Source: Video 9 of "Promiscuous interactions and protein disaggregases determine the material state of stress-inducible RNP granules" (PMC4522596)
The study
The authors examine the material properties of P bodies and stress granules, mainly in budding yeast, and test how these granules relate to misfolded proteins and to the chaperones that handle them.

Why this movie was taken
It compares a stress granule protein with a misfolding-prone protein in the same living cells. Budding yeast express Pbp1-GFP from its own locus (green, left panel; a stress granule protein, labelled SG) and, from a plasmid, mCherry-tagged Ubc9ts, a thermo-labile, misfolding-prone variant of Ubc9 (red, middle panel). The right panel is the transmitted-light view. Cells are filmed at 25°C before stress, exposed to a robust heat shock at 46°C (2 h in the related figure), then returned to 25°C. Wide-field time-lapse; stage, time and temperature are printed in the frames, and the last frame reads recovery, 740 min. It is not stated whether that clock starts at the return to 25°C. Scale bar 5 µm in the related figure.

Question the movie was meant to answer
How is each of the two proteins distributed in the cell before, during and after heat shock, and do they behave alike or differently over time?

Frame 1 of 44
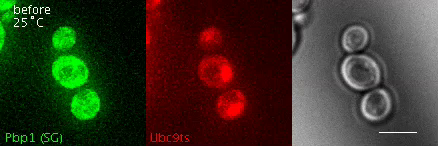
These budding yeast cells are unstressed, and both proteins look soluble. Pbp1, the yeast relative of ataxin-2, is an RNA-associated protein that in other work joins stress granules when translation collapses and mRNAs are released from ribosomes. Here Pbp1-GFP spreads through the cytoplasm of all three cells without any distinct granule. In the large middle cell it is depleted from a wide central area, probably the vacuole, and from a smaller patch near one side.

Ubc9ts is a destabilised form of the SUMO-conjugating enzyme, which folds well enough at 25°C but tends to unfold when heated. It is diffuse in the cytoplasm and concentrated in one broad, smooth region per cell. In the middle cell this region lies about where Pbp1 has its smaller gap, so it is most likely the nucleus, where Ubc9 normally works, rather than an aggregate; no nuclear marker confirms this.

Heating to 46°C will challenge both systems at once: mRNPs may condense, while unfolded Ubc9ts may aggregate and need chaperones such as Hsp104 and Hsp70 to refold it or hold it for degradation. The experiment asks whether the two proteins then share assemblies, and whether they clear together once the cells return to 25°C.

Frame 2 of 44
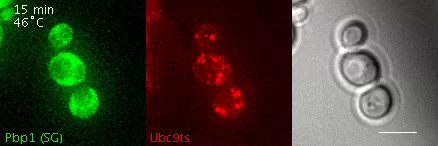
Within 15 min at 46°C, Ubc9ts has lost its soluble state and collected into many separate aggregates, while Pbp1 has not yet visibly condensed. Each of the three cells now carries several compact Ubc9ts foci on a weaker diffuse background, and the broad, probably nuclear, pool is no longer a smooth region. Heat has probably unfolded the destabilised enzyme and exposed hydrophobic surfaces that stick together at many sites. In other yeast work, Hsp42 helps gather such early aggregates, and Hsp70 and Hsp104 bind them, but no chaperone is labelled here.

Pbp1-GFP remains diffuse in the same cells, with only shallow gaps and no matching foci. Misfolded Ubc9ts therefore seems to aggregate before stress granules assemble, and without needing a Pbp1 scaffold. The transmitted-light focus has shifted, so very small Pbp1 granules could be missed, though Ubc9ts foci are well resolved.

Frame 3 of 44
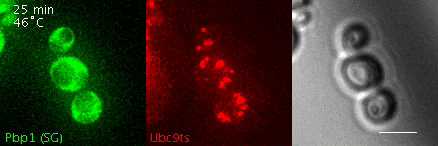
Over these ten minutes at 46°C, Ubc9ts aggregation goes further. In the upper and middle cells the enzyme now sits in fewer, well-separated clumps on a weaker diffuse background, while the lower cell keeps a cluster of foci and some haze between them. Soluble Ubc9ts is probably still misfolding and adding to existing aggregates, and small aggregates may be meeting and sticking together. No fusion can be followed between two frames this far apart, and a focus shift could hide some foci.

Pbp1 still forms no clear granules. It is slightly uneven in the cytoplasm, and a round compartment, probably the vacuole, excludes it more sharply in the upper and middle cells; the new focal plane may account for much of this. The brightest Ubc9ts clumps have no matching Pbp1 spots, so the misfolded protein still gathers without visible stress granules. Either mRNP condensation needs longer heating, or any early granules are too small to resolve.

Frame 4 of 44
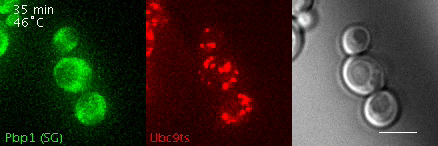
Ubc9ts has passed its fast phase of aggregation and now changes little. Each cell keeps roughly the same pattern of clumps relative to its outline as ten minutes ago, without converging into one deposit. The sharper transmitted-light view shows a large round compartment in each cell, most likely the vacuole. In the middle and lower cells the main clumps lie around it, forming an arc in the lower cell, so aggregates are probably confined to the cytoplasm between vacuole and cell wall. Their stable layout suggests solid, poorly mobile material, perhaps in a heat-stiffened cytoplasm with little ATP to drive transport or disaggregation; none of this is measured here.

Pbp1 remains largely diffuse but slightly grainy. In the lower cell its richest patch now lies on an Ubc9ts clump, too faint to call a granule; it may be the start of condensation at misfolded protein, or simply thick cytoplasm. Its vacuolar gap is softer again in the upper cell, supporting focus as the main cause of the earlier sharpening. Stress granule assembly still lags behind misfolded-protein aggregation.

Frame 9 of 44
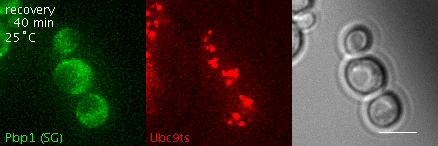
Pbp1 does condense, late and weakly, and it does so on the misfolded protein. By 65 min at 46°C the lower cell has a few Pbp1-GFP foci, and at 20 min of recovery they stand out most, about 70% above the cell mean at the largest Ubc9ts clump; the middle cell shows one too. Each lies on an Ubc9ts clump, but many bright clumps carry little Pbp1, so bleed-through is unlikely. These are probably small stress granules seeded on, or caught in, existing aggregates. In other work, granules formed at 46°C also carry Hsp104 and Hsp42 (PMC8153170). By 40 min, here, the foci are fading while diffuse Pbp1 remains; its overall dimming since the start may be bleaching, focus or low synthesis.

Ubc9ts aggregates outlast the heat: they kept nearly the same layout from 35 to 65 min, and every cell still carries compact clumps. After cooling they are fewer and more grouped. The middle cell has lost many small foci on one side and holds an elongated clump on the other, and the lower cell's arc has become two main groups; clustering, early dissolution or focus could explain this. No diffuse, nuclear-like Ubc9ts pool has returned. No new buds appear, consistent with arrested growth.

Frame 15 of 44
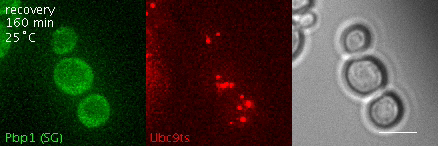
Ubc9ts aggregates have become mobile but are cleared only slowly. In the middle cell, the clump at one side breaks into a chain of separate foci by 80 min, then regroups and changes shape at almost every time point, ending as a short row near the cell's centre. The clusters at 40 min were therefore probably loose groups rather than coalesced deposits. The cytoplasm has probably regained fluidity or active transport, unlike the nearly fixed layout during heat. The lower cell's largest clump, however, stays in place, perhaps tethered or too big to move.

Aggregate signal declines gradually in the upper and middle cells, consistent with slow chaperone-driven disaggregation, although bleaching and focus may contribute. No diffuse nuclear pool reappears.

Pbp1 has let go of the aggregates. No distinct Pbp1 focus is left on the clumps after about 40–60 min; only a faint enrichment lingers to about 100 min or a little longer, and by 160 min Pbp1 is even around the vacuole. The lower cell's largest clump, which carried the clearest Pbp1 focus, stays bright without it. The Pbp1 condensates thus dissolved within about an hour, while Ubc9ts remains aggregated, so the two probably differ in how tightly they are held or how readily chaperones release them. No new buds appear on these three cells, so growth probably remains arrested.

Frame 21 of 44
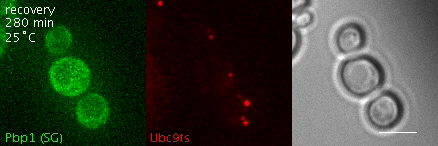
Ubc9ts aggregates are now being cleared unevenly, from cell to cell and from clump to clump. The middle cell's short row breaks into smaller, shifting foci that fade until one weak focus remains, while the lower cell's largest clump stays bright in the same place. Because both were imaged together, bleaching or display scaling alone cannot explain the difference, although wide-field focus could still hide some foci. This strengthens the case for disaggregation, probably by Hsp104 with Hsp70, with small aggregates offering more accessible surface than large, compact ones. Whether the released protein refolds or is degraded cannot be told, since no clear diffuse or nuclear pool returns.

Two foci at the far side of the lower cell look like one at 240 min but are separate again by 260 min, so they overlapped or touched without lasting fusion, as expected of solid material.

Pbp1 stays cytoplasmic, forms no granules and no longer follows Ubc9ts. It brightens by about a sixth in the middle cell, so protein synthesis is probably recovering there first; the lower cell shows no such rise. These cells still make no new buds.

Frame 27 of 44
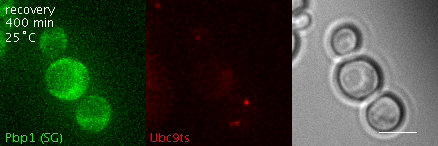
The middle cell has almost finished clearing its visible Ubc9ts aggregates. Its last focus weakens, is still faintly visible at 380 min and is gone by 400 min. From about 300 min a faint, diffuse Ubc9ts signal builds on the same side of the cell and is still there as a soft patch after the focus goes. This is the first clear hint of a returning soluble pool, from protein released by disaggregation, new synthesis or both; it may be partly nuclear, though blurred out-of-focus material remains possible.

The lower cell lags: its largest clump dims but holds its place, while two smaller foci keep moving, overlapping at 300 min, separating by 320 min, and touching again at 400 min. Repeated contact without clear lasting fusion again suggests solid aggregates. The upper cell keeps one weak focus.

Pbp1 forms no granules. In the middle cell it becomes richer on the side away from the large round compartment, probably the vacuole, so this looks like displaced cytoplasm. The middle and lower cells look slightly larger, perhaps resuming growth, but make no buds.

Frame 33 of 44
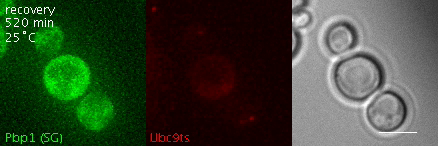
The middle cell now keeps its Ubc9ts soluble: after its last focus went, a diffuse signal strengthens and spreads from a one-sided patch across the cytoplasm without new aggregates. Because the rise follows the loss of visible foci, new synthesis from the plasmid probably contributes, alongside any protein refolded after disaggregation. The pool is richest where Pbp1 is rich, most clearly at 480 min, and both thin out over the large compartment, probably the vacuole. It is therefore mainly cytoplasmic, so my suggestion of a partly nuclear patch looks weaker; the smooth concentration seen before stress has not returned.

The lower cell's largest clump fades further and leaves its long-held place after about 480 min, perhaps having shrunk enough to come loose. Its identity at 520 min is uncertain, but weak foci persist, as in the upper cell.

Pbp1 forms no granules; its changing pattern tracks the vacuole's position and focus. The middle cell enlarges slightly but makes no bud, so growth may be resuming before division.

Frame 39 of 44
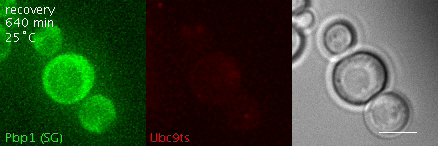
The lower cell now reaches the stage the middle cell passed earlier: its Ubc9ts aggregates shrink to a small, wandering focus, distinct until about 600 min, not clearly seen at 620 min and faintly back at 640 min. Slow disaggregation is the likely cause. A faint diffuse Ubc9ts signal surrounds the focus but hardly strengthens, so most of the lost material has not visibly returned to a soluble pool. In the upper cell, where weak spots remain, the diffuse signal rises a little, which release from aggregates or new synthesis could feed.

The middle cell stays free of aggregates, but its diffuse Ubc9ts dims, mainly after about 580 min, so the earlier rise was not sustained. Dilution by growth, degradation or bleaching could each explain this.

The middle cell is also about a tenth wider in diameter, clearer evidence of renewed growth, yet it makes no bud. Its Pbp1 stays bright despite the larger volume, suggesting continued synthesis, and forms a cytoplasmic rim, thickest on one side, around the probable vacuole. Pbp1 forms no new granules, so this late clearance of Ubc9ts proceeds without visible stress granules.

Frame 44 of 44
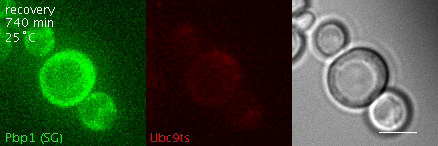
The three cells end with little aggregated Ubc9ts left and a weak soluble pool, so the heat-induced aggregation looks largely reversible, though slow. The lower cell still shows a small focus at 660, 680 and 720 min, lost from clear view between, and only a soft patch at 740 min; a single frame without it does not prove that it has dissolved. The upper cell's diffuse Ubc9ts keeps rising and ends with a similar patch. These patches could be protein returning to a probable nucleus, but a defocused remnant looks the same, and the lower cell has shifted focus. The middle cell's diffuse Ubc9ts recovers slightly, mostly where its Pbp1-rich cytoplasm is thick, so the earlier dimming was not a steady decline.

The middle cell keeps swelling without a bud, suggesting continued growth with division still delayed.

Pbp1 remains diffuse around the probable vacuole. Its few weak foci, which lay on Ubc9ts clumps at 65 min of heat and 20 min of recovery, were gone many hours before the last Ubc9ts aggregates. The two proteins can thus share sites under heat, but they leave on very different schedules. If heating lasted 2 h, larger granules that formed after 65 min could have been missed.

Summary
Heat unfolds the destabilised enzyme Ubc9ts, and unfolded molecules stick together until the cell dissolves or degrades them. Before stress, Ubc9ts was diffuse with one smooth, probably nuclear, concentration per cell, and Pbp1 was diffuse in the cytoplasm. By 15 min at 46°C, Ubc9ts had collected into many foci, which kept nearly the same layout from 35 to 65 min. Pbp1 condensed later and weakly: by 65 min, and most clearly at 20 min of recovery, the lower cell had a few Pbp1 foci and the middle cell one, lying on Ubc9ts clumps. These foci faded by about 40–60 min, leaving only a faint enrichment for a while. The Ubc9ts aggregates became mobile and faded over hours, probably through Hsp104 and Hsp70, which were not labelled. The middle cell lost its last focus by 400 min, while its diffuse Ubc9ts had been building since about 300 min. The lower cell's largest clump held its place until about 480 min, and a small focus was still seen at 720 min. By 740 min only weak, soft signal was left. Dissolution is therefore clear, but refolding is not, because degradation, dilution or bleaching could also lower the signal. The middle cell enlarged without budding.

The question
Both proteins are largely soluble before stress, although Ubc9ts alone has a concentrated pool (frame 1). During heat Ubc9ts aggregates first and strongly in every cell (frames 2–4); Pbp1 stays mostly diffuse and then forms a few weak foci on some Ubc9ts clumps (frames 7–8). They therefore partly share sites but separate in recovery: Pbp1 is diffuse again within about an hour or two, whereas Ubc9ts foci persist, move and fade for many hours (frames 9–43). In the companion movie, Nrp1 granules follow a similar schedule, appearing by about 35 min of heat and gone by 60–100 min of recovery while Ubc9ts foci remain. Faster dissolution of stress granules than of aggregates is thus supported in both movies.

The Pbp1 evidence here is modest. Foci are clear mainly in one cell, wide-field blur could hide small ones, only three cells are followed, and granules could have grown further after 65 min if heating lasted 2 h.

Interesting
1. The lower cell's largest Ubc9ts clump carried the clearest Pbp1 focus, lost it within about an hour and then stayed for some eight hours more. Pbp1 may sit on the aggregate surface or be an easier substrate for disaggregases; co-location is measured, the cause is a guess. In other work, stress granules formed at 46°C need Hsp104 to dissolve (PMC8153170). Two-colour imaging with an Hsp104 reporter, in wild-type and Hsp104-deleted cells, would test it.

2. The middle cell grows from roughly 5.5 to about 8 µm across between 160 and 740 min, and its probable vacuole is large, yet it makes no bud; the other two enlarge much less. It also clears Ubc9ts first and has the brightest Pbp1. Recovered synthesis may support both growth and clearance before cell-cycle entry resumes, but three cells cannot establish this. Whi5 and septin reporters, many tracked cells, and cycloheximide added at recovery would help.

3. The largest clump stays in place while smaller foci move and touch without clear lasting fusion. It may be tethered, perhaps to a vacuole or nucleus, or simply too large to move; this is moderately supported. Confocal stacks with organelle markers, FRAP and Hsp42 deletion could distinguish these.

